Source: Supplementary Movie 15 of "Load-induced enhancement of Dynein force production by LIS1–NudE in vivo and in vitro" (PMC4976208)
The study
The authors hold single moving lipid droplets in living COS1 cells with a stationary optical trap, as a controlled obstacle, and record attempts to pull away from the trap centre. They use siRNA to test what the dynein regulators LIS1, NudE/NudEL and the dynactin subunit p150Glued contribute.

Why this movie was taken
It is one of three example movies of cells treated with siRNA against NudE and NudEL together (combined 10 nM; trapping 48 h after transfection). It is a single-panel differential interference contrast (DIC) view with no fluorescent marker; grey levels show optical contrast only. Lipid droplets have one bright and one dark side; trapped droplets in the study were about 400-760 nm across. The trap is approximately at the centre of the field. A thin square outline is drawn there; the paper does not explain it. A small clock at the bottom edge is hard to read, and the frame interval is not stated. The caption gives a 1 µm scale bar, but none is evident in the frames checked. Some overlaid text was added by the authors.

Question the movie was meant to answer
In a cell with reduced NudE and NudEL, how does a lipid droplet held in the trap behave over time, and does it leave the trap?

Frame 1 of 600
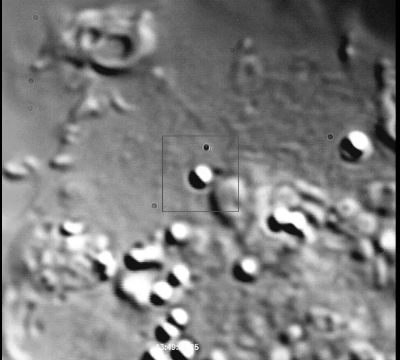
This COS1 cell stores neutral lipid in droplets, each an oily core under a phospholipid monolayer, which motors haul along microtubules: dynein toward the minus ends, usually near the nucleus, and kinesins mostly toward the periphery. The lipid's high refractive index gives the droplets their strong two-sided DIC relief, and also lets a focused laser hold one. A stationary trap acts like a spring, so the restoring force grows as motors drag the droplet off centre, and the motors must build up force to escape. From other work, NudE/NudEL bind dynein and recruit LIS1, which helps dynein stay attached to the microtubule under load. This cell was treated with siRNA against both NudE and NudEL, so the test is whether its motors can still respond to such an obstacle.

At the start, a single compact droplet lies within the outlined central region, in fairly smooth cytoplasm and beside a larger, curved-edged structure, possibly a vacuole or membrane fold. Many other droplets crowd the more granular cytoplasm nearby, some touching in clusters, so the cell holds plenty of lipid. The central droplet is probably the trapped one, but microtubules and motors are invisible here, and one frame cannot show whether it is pulling, in which direction, or how well the knockdown worked.

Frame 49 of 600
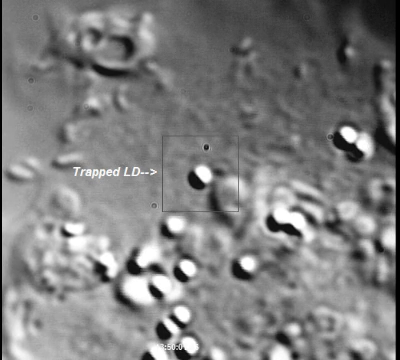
The trapped droplet is not making headway against the trap. The authors' label confirms that the central droplet is the trapped one, and it keeps the same position and sharp relief throughout, with no resolved excursion that would mark a sustained pull. Its motors may be detached, may release before much force builds, or may pull too weakly to shift it visibly; this view cannot separate these, or tell dynein from kinesin.

The surrounding cytoplasm is still mobile. In the nearby cluster, untrapped droplets shift by a fraction of their diameter and rearrange against each other, while farther off two overlapping droplets slide apart until both are distinct. Motors, neighbours pushing and cytoplasmic agitation could all contribute, with some change in focal height. So the stillness of the central droplet is local, as expected for trap confinement, and without a control cell it cannot yet be credited to NudE/NudEL loss.

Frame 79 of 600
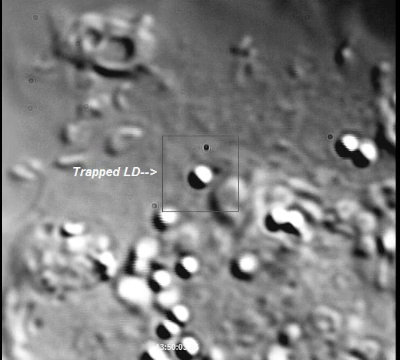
The trap still holds the droplet: it stays centred, with no resolved excursion, so its motors have not produced a visible sustained pull. Displacements of tens of nanometres, which a stiff trap could permit, might be missed here.

The untrapped droplet nearest the trap moves about half its diameter away from the lower cluster, mostly late in the interval. Within the cluster, another droplet slides across the large body it overlapped, uncovering a blurred neighbour. Short motor runs could drive both, but so could pushing or tethering between droplets.

A low-contrast body travels farther, several droplet diameters through the smooth region, changing from a ring-like to a bent-rod outline as it goes. It is perhaps a vesicle or tubular organelle carried by motors, though it could instead be drifting above or outside the cell. If it is intracellular, long-range movement persists after siRNA treatment, but that would not show which motor works or how dynein performs under load.

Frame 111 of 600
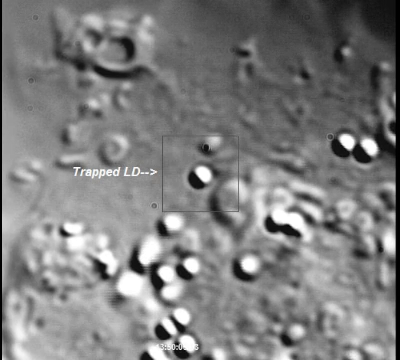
The trapped droplet still makes no visible headway, even though the cytoplasm right beside it supports movement. A smaller, fainter body comes into view next to the droplet, shifts about a droplet diameter away, pauses there, then crosses to the other side of the region above it, with most of that crossing in one short step. It is probably a small vesicle or an out-of-focus droplet on a brief motor run, though drift through the focal plane could look similar. The trapped droplet does not follow, so the two are probably not firmly linked. Local crowding alone is a less likely reason for its stillness, but motor failure is not thereby shown.

The untrapped droplet just below reverses its earlier excursion, returning about half a diameter toward the cluster, late and quickly. Opposing motors or elastic recoil could do this. Farther away, the paired droplets separate more clearly, and the bent-rod body rounds into a ring with little net travel, probably by turning or changing shape.

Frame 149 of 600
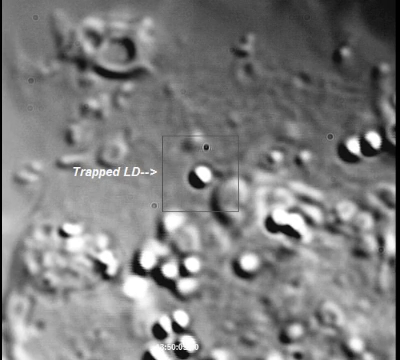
The trapped droplet still shows no resolved excursion, while untrapped cargo around it keeps moving. The cell can therefore still displace droplets and vesicles, but whether the trapped droplet's motors are unbound or binding and letting go early remains hidden.

The small faint body above it shifts sideways by about a droplet diameter, mostly early, and later blurs, perhaps by changing depth. The trapped droplet again does not follow. On the far side of the nearby curved structure, two small droplets appear one after the other; the second moves in toward the first. They are probably vesicles or droplets that motors carry into focus.

The paired droplets farther out reverse their earlier separation: they come together midway, then part with their shared axis turned. They keep distinct outlines, so they touched or overlapped in depth without fusing. In the cluster, the large body resolves into lobes, and late on a lower droplet swings quickly past its neighbour, through a motor run or release of a tether.

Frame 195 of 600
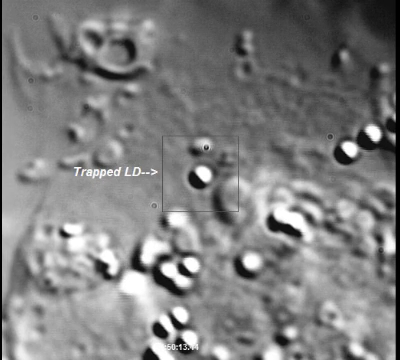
The trapped droplet remains centred and sharply defined, with no resolved pull, for about four more seconds by the hard-to-read clock. Its motors are still not producing enough sustained force to move it visibly, while smaller cargo travels right up to it.

Of the two small bodies beyond the curved structure, the nearer one fades and drifts step by step toward the trap. A faint body then appears beside the trapped droplet, probably the same one. A short motor run with a change of depth would fit, though drift cannot be excluded. The body above the trapped droplet also blurs, then sharpens midway, shifted sideways and slightly closer, without displacing it.

The distant paired droplets first swing level, then tilt and separate in one quick step at the end, suggesting a motor pull or a released tether. In the cluster, a lower droplet closes against its neighbour, but lobed outlines give no evidence of fusion. Movement therefore persists in this treated cell, but its dependence on dynein is unresolved.

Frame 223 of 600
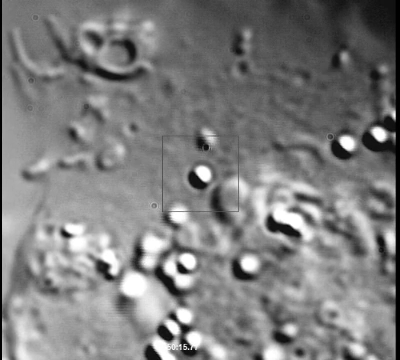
The trapped droplet stays centred for roughly two more seconds, so its motors still build no visible sustained pull. The small body above it moves about half its diameter away from the trap, almost entirely in a quick step at the end, while its outline tilts. A motor run or a released tether could do this, and the trapped droplet again does not follow. The faint body that had reached its side fades from view, so it did not stay there as a stable, visible attachment.

The distant paired droplets close up midway with their axis nearly level, then part wider than before. This repeated approach and separation suggests alternating forces, perhaps opposing motors or an elastic link, rather than steady transport.

In the cluster, one blurred body resolves into two lobes and its large neighbour rounds up. Thin curved tubules or membrane folds elsewhere also sharpen, so a slight focal change probably contributes, and neither droplet division nor new membrane growth should be inferred.

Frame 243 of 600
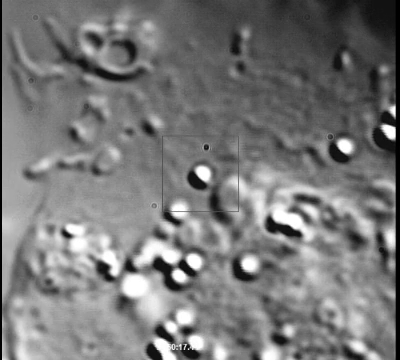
A small cargo makes its clearest directed run so far, while the trapped droplet stays centred with no resolved pull. The faint body above the trap holds still at first, then crosses the smooth cytoplasm in one direction, covering more than two trapped-droplet diameters in under two seconds, quickly at first and more slowly toward the end. Taking that droplet as 400-760 nm across, the cargo moves at roughly 1 µm/s, as expected for a microtubule motor. Such a run makes simple tether recoil less likely, and shows that fast transport of a light, untrapped cargo persists after siRNA. It does not reveal dynein or kinesin, nor performance under load.

In the cluster, a two-lobed body swings round against its neighbours, and a small body becomes visible between the cluster and the droplet nearest the trap. The distant pair separates further, mostly early, as the outer member moves toward the next droplet along.

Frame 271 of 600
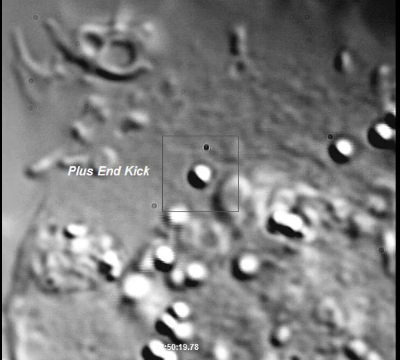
The trapped droplet's motors now make a brief pull. Over about 0.4 s they drag the droplet by a little over a quarter of its diameter, roughly 100-200 nm, away from the curved structure and into the smooth cytoplasm; it then snaps back to the trap centre within about 0.2 s. The authors label it a plus-end kick. The motor is therefore probably a kinesin, which walks against the trap's spring until it detaches, letting the laser pull the droplet back. The polarity rests on their label, since no microtubules are visible. This argues against the droplet having no working attachment to microtubules, and shows that outward force generation persists after siRNA, though not enough for escape here. A single kick says little about dynein under load.

The small cargo ends its fast run and mostly hovers, then edges farther from the trap late on. In the cluster, droplets rearrange in steps: the elongated upper mass gives way to a distinct round droplet, and a lower one becomes partly hidden beside its neighbour, with no evidence of fusion.

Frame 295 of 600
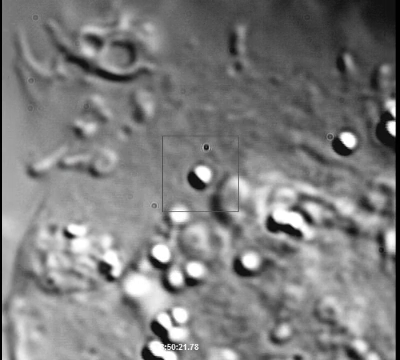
The trapped droplet's motors probably pull once more, but weakly. Right at the start the droplet shifts again in the direction of the kick, by less than a tenth of its diameter, about 30-50 nm; it stays displaced for most of a second, then returns to the trap centre and remains there for the last second or so. The authors do not label it, and an untrapped droplet farther into the granular cytoplasm shifts slightly the same way at about the same time, so cytoplasmic movement could contribute. If it is a pull, a motor re-engaged within a second of letting go, again toward the labelled plus end, and gave up at much lower force. Nothing here shows dynein pulling the other way.

Untrapped cargo remains mobile. Beyond the trap on the smooth side, a faint elongated body makes small shifts, then moves farther from the trap and turns upright in a quick late step, probably by a motor pull or a released tether. The distant droplet pair drifts by roughly a third of a diameter in the same general direction, the inner member mostly early and the outer one late, so they do not move as a rigid unit.

In the cluster, a partly hidden droplet becomes distinct beside its neighbour, and a nearby ring-like vesicle sharpens, partly through changing depth.

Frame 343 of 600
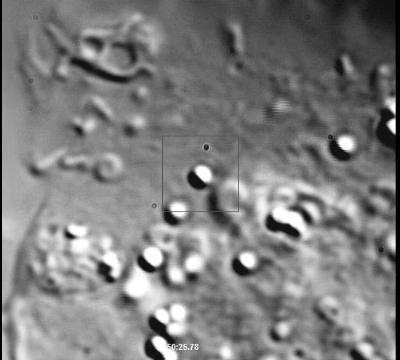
Four seconds pass on the on-screen clock without another resolved pull: the trapped droplet stays centred. The kick and the weaker displacement after it did not lead into a growing series of attempts, which suggests motors bind rarely or let go before building much force. The boundary of the neighbouring curved structure edges up to the droplet late on, without visibly displacing it.

Small cargo remains active. A small body appears beyond the curved structure partway through, lingers, then shows as a striped blur at the end. Since interlacing records each frame's two halves at different moments, this points to fast movement, probably the start of a motor run.

On the smooth side, the elongated body resolves into two that part, through fission of a tubule or separation of overlapping vesicles. The cluster's upper droplet drifts about a third of its diameter from the trap, starting midway and fairly steadily. The droplet just below the trap instead gains two-sided relief with little sideways travel, so it has probably changed depth.

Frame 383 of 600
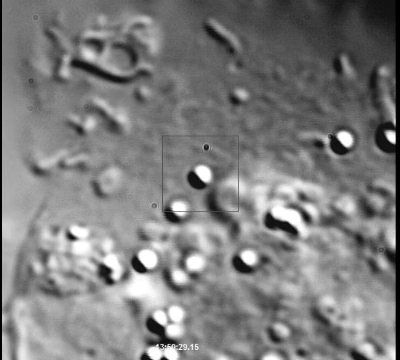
The trapped droplet's motors still produce no resolved pull: it stays centred for a further 3.4 seconds by the on-screen clock, so the earlier kick remains its only large one.

The small body blurred at the end of the last interval does go on to run, as suggested. It crosses the cytoplasm beyond the trap by nearly two trapped-droplet diameters, quickly at first, then pausing for about a second before another step. Runs and pauses suit a motor that detaches and rebinds. The run points roughly the same way as the plus-end-labelled kick, so kinesin is a reasonable guess, but local microtubule polarity is unseen.

Other small organelles respond late. A ring-like vesicle moves away from the neighbouring tubule toward the cluster, and a bent rod tilts and lengthens in outline. Of the two bodies that had parted, the one nearer the trap slides about half a droplet diameter away from it until it lines up with a short rod beside it, the two looking like one longer rod, by overlap or perhaps fusion; its former partner stays apart. Unloaded transport thus continues, while performance against the trap remains weak or infrequent.

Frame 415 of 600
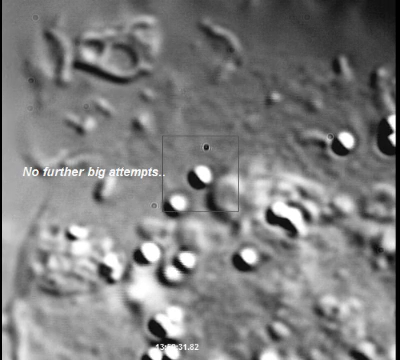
The trapped droplet's motors remain without a resolved pull for another 2.7 seconds. The droplet stays centred, and the authors now add "No further big attempts", their judgement that the earlier plus-end kick was not followed by a comparable one. "Big" leaves room for small pulls hidden in this view. Motors may rarely rebind, or may detach before much force builds; one cell cannot tie this to NudE/NudEL loss.

Untrapped droplets keep moving. Below the trap, one member of a pair gains two-sided relief, probably as its depth changes, then shifts toward the smooth region along with its partner late on. The droplet beside them moves a fraction of its diameter toward the trap, also late.

The long rod separates again into two bodies, which favours overlap over the fusion I suggested. The ring-like body turns into a rod outline, probably by tilting. The small cargo that had been running soon fades from focus; a similar body appears farther along late, but its identity is uncertain.

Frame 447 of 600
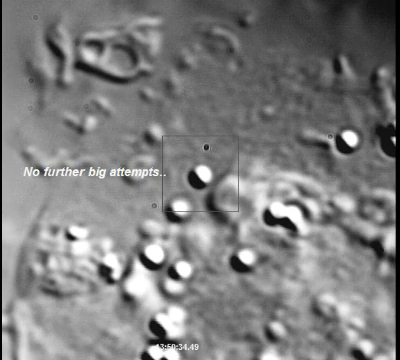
The trapped droplet's motors still produce no resolved pull, and it remains centred for another 2.7 seconds, in line with the authors' label. Each quiet interval makes frequent strong attempts less likely, but does not identify the limiting step.

The ring-like body on the smooth side drifts about one and a half trapped-droplet diameters toward the trap, flipping from rod to ring, back to rod and to ring again. The repeated change supports tilting of a flattened or cup-shaped organelle; such tumbling suggests loose attachment or passive drift rather than a firmly held motor cargo, possibly even outside the cell. A smaller body closer to the trap also creeps toward it.

Below the trap, the droplet pair moves the opposite way, gradually, by about half a diameter; its upper member swings round its partner, which loses relief, probably by changing depth. These opposed movements argue against whole-cell drift. Steady motion this slow could come from cytoplasmic flow, neighbours or a tether as readily as from motors.

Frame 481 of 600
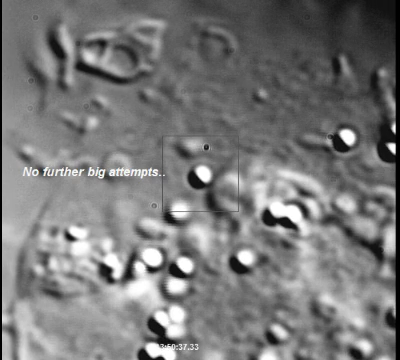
The trapped droplet's motors still show no resolved pull over another 2.8 seconds, even as small cargo moves up beside it. The small body that had been creeping toward the trap now makes a quick run, covering just over one trapped-droplet diameter within half a second. That is at least about 1 µm/s, in the range of a microtubule motor. It then hovers close to the trapped droplet, jittering and blurring, as if the motor had let go or met resistance. The run goes roughly opposite to the plus-end-labelled kick, so dynein is possible, but local microtubule polarity is unseen, and a small unloaded cargo does not test dynein under load.

The ring-like body reverses, drifting about one droplet diameter away from the trap, which fits loose, wandering movement better than steady transport. In the cluster, a small droplet becomes distinct beside its larger neighbour and a merged outline resolves into separate bodies, probably through rearrangement and changing depth rather than division.

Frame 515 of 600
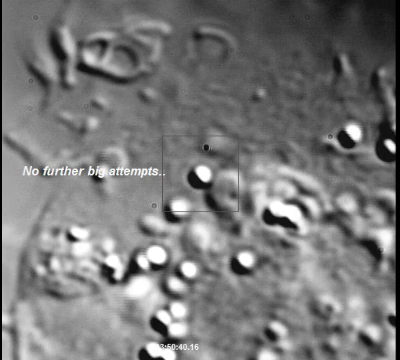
The trapped droplet's motors still make no resolved pull over another 2.8 seconds, while lighter cargo passes beside the droplet. The small body hovering next to the trap shifts in steps toward the curved structure, by about one trapped-droplet diameter in all, then fades, probably by changing depth. It neither stays beside the droplet nor displaces it, so a lasting link between the two is unlikely.

On the smooth side, a blurred body near the cluster sharpens as it moves toward the ring-like organelle. It hardly moves at first, then covers roughly one droplet diameter in the last second or so. That is slower than the earlier runs, so a loaded or interrupted motor is possible, but so is drift into focus.

In the cluster, one droplet shifts about a third of its diameter, mostly early, while its partner below stays near its place. The inner member of the distant pair moves by a similar amount late. Such uncoordinated steps fit local pulls or pushes better than whole-cell drift.

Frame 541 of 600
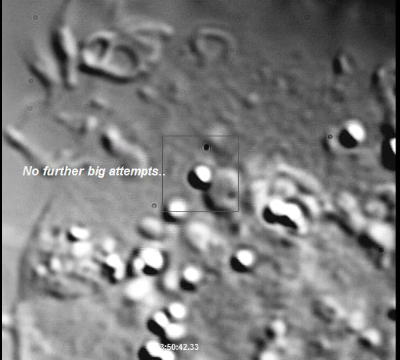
The trapped droplet's motors make no resolved pull for another 2.2 seconds by the on-screen clock. A faint body beside the trap moves away by just under a droplet diameter early on, then blurs, and the trapped droplet does not follow.

On the smooth side, the small body that had been approaching the ring-like organelle draws alongside it in a quick early step, a little over half a droplet diameter in a third of a second, as a motor run would allow. The ring then opens out beside it, more gradually, until the two look like one wavy tubule. They may have joined, but the earlier rod that came apart again makes overlap equally plausible. A flexible, curled tubule now explains this organelle's ring-to-rod changes better than the rigid tumbling cup I suggested.

In the cluster, the lower neighbour of one droplet swings round to its side, in a step fast enough to blur it midway, by a motor pull or a released tether.

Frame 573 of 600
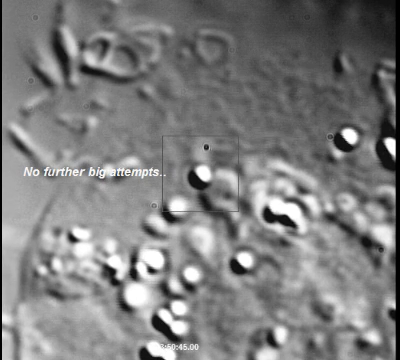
The trapped droplet's motors make no resolved pull for another 2.7 seconds by the on-screen clock, so with the movie nearly over, the plus-end-labelled kick is still its only large attempt.

On the smooth side, the wavy tubule comes apart early into two bodies. The one farther from the trap first draws back by nearly half a droplet diameter, then turns and moves toward the droplet cluster by almost two trapped-droplet diameters, fastest around the middle of the interval and more slowly later, until the two lie end to end. This second parting makes the joining I suggested less likely; transient contact or overlap fits better, though fission remains possible. A short motor run or elastic pull could move that body.

In the cluster, a small droplet jitters against its large neighbour fast enough to blur, without travelling far, as a tethered or crowded droplet would. The inner member of the distant pair shifts about a third of its diameter, partly late. Cytoplasmic movement therefore persists, while the trapped droplet neither escapes nor tests dynein visibly.

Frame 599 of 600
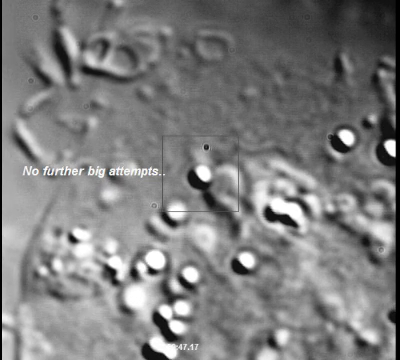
The trapped droplet's motors make no resolved pull in the last 2.2 seconds on the clock. Across about 50 seconds of movie it shows one clear kick, labelled plus-end, and a far weaker displacement the same way soon after, and it never escapes. This fits motors that rarely bind or soon let go under load, and no dynein-driven pull is evident. NudE/NudEL loss is a plausible cause of weak minus-end effort, but that needs control cells and many droplets.

Untrapped cargo stays active. On the smooth side, the outer of the two parted bodies moves about one trapped-droplet diameter farther toward the cluster, in steps with a brief pause, while its partner stays behind and fades. This again favours transient contact over joining. A small body emerges between the distant pair and moves away by about a droplet diameter, sharpening and slowing, probably a motor run combined with a change of depth. In the cluster, the small jittering droplet draws up slightly along its large neighbour's edge and becomes more compact in outline, so it is loosely held, with no sign of fusion.

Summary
Motors carry this COS1 cell's lipid droplets and small organelles along microtubules, while a laser trap opposes one droplet like a spring. Clock differences give about 0.083 s per frame and 50 s in total. The trapped droplet shows no resolved pull for about 21 s. At about 21.5-22 s (frames 258–264) it makes one excursion of a little over a quarter of its diameter, roughly 100–200 nm, and snaps back. The authors label it a plus-end kick, so a kinesin probably pulled and then let go. Within a second a weaker, unlabelled displacement of about 30–50 nm follows in the same direction (frames 272–280), probably a second, feebler pull. No further resolved pull follows through frame 599, about 26 s later.

Elsewhere, small cargo makes quick runs, including one of roughly 1 µm/s at about 18.5–20 s and one toward the trap at 37–40 s. Untrapped droplets jitter, part and rearrange throughout. Transport therefore persists after siRNA, while pulling against the trap is rare. Motors that seldom bind, or soon release under load, would fit.

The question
The movie answers the descriptive question clearly for this droplet, and the wider question about NudE/NudEL only partly. The droplet stays centred, kicks once toward the labelled plus end, shifts weakly the same way once more, returns, and does not escape by frame 599. Frames 481 and 599 show it still held under the label "No further big attempts". No minus-end pull is resolved, which is compatible with dynein that cannot sustain force without NudE/NudEL. In a companion movie of escaping droplets (Supplementary Movie 3), a droplet makes labelled plus-end tries and then a minus-end pull lasting about 3 s and covering more than half its diameter; that sustained pull is what is missing here. In wild-type COS-1 cells, dynein's force and persistence grow with successive attempts while plus-end forces stay constant (PMC6335402), so a surviving plus-end kick without minus-end pulls would fit a dynein-side defect. Displacements below roughly 20–30 nm could be missed, however, and polarity rests on the authors' label. One droplet, with no knockdown measurement here and trap stiffness not known to match, cannot establish the cause.

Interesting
1. Small cargo runs at about 1 µm/s (frames 223–243, 447–481), the second roughly opposite to the labelled kick. NudE/NudEL loss might spare lightly loaded transport, including dynein's. I am fairly sure of the runs, but not of the motor. Tracking cargo with labelled microtubule plus ends, in control and siRNA cells, would test this.

2. A ring-like organelle turns into a rod and back, opens into a wavy outline beside a smaller body, then the two part (frames 415–573). This could be a curled tubule, perhaps a mitochondrion or endosome, making transient contacts. I have moderate confidence in the shape change and low confidence in true contact. Organelle markers with fast three-dimensional imaging would separate contact from overlap.

3. Two distant droplets repeatedly approach, turn and part without fusing (frames 49–243). Opposing motors or an elastic tether could link them. I am confident of the motion, but the mechanism is a guess. Trapping one while tracking its partner, with and without nocodazole, would test for linkage and microtubule dependence.

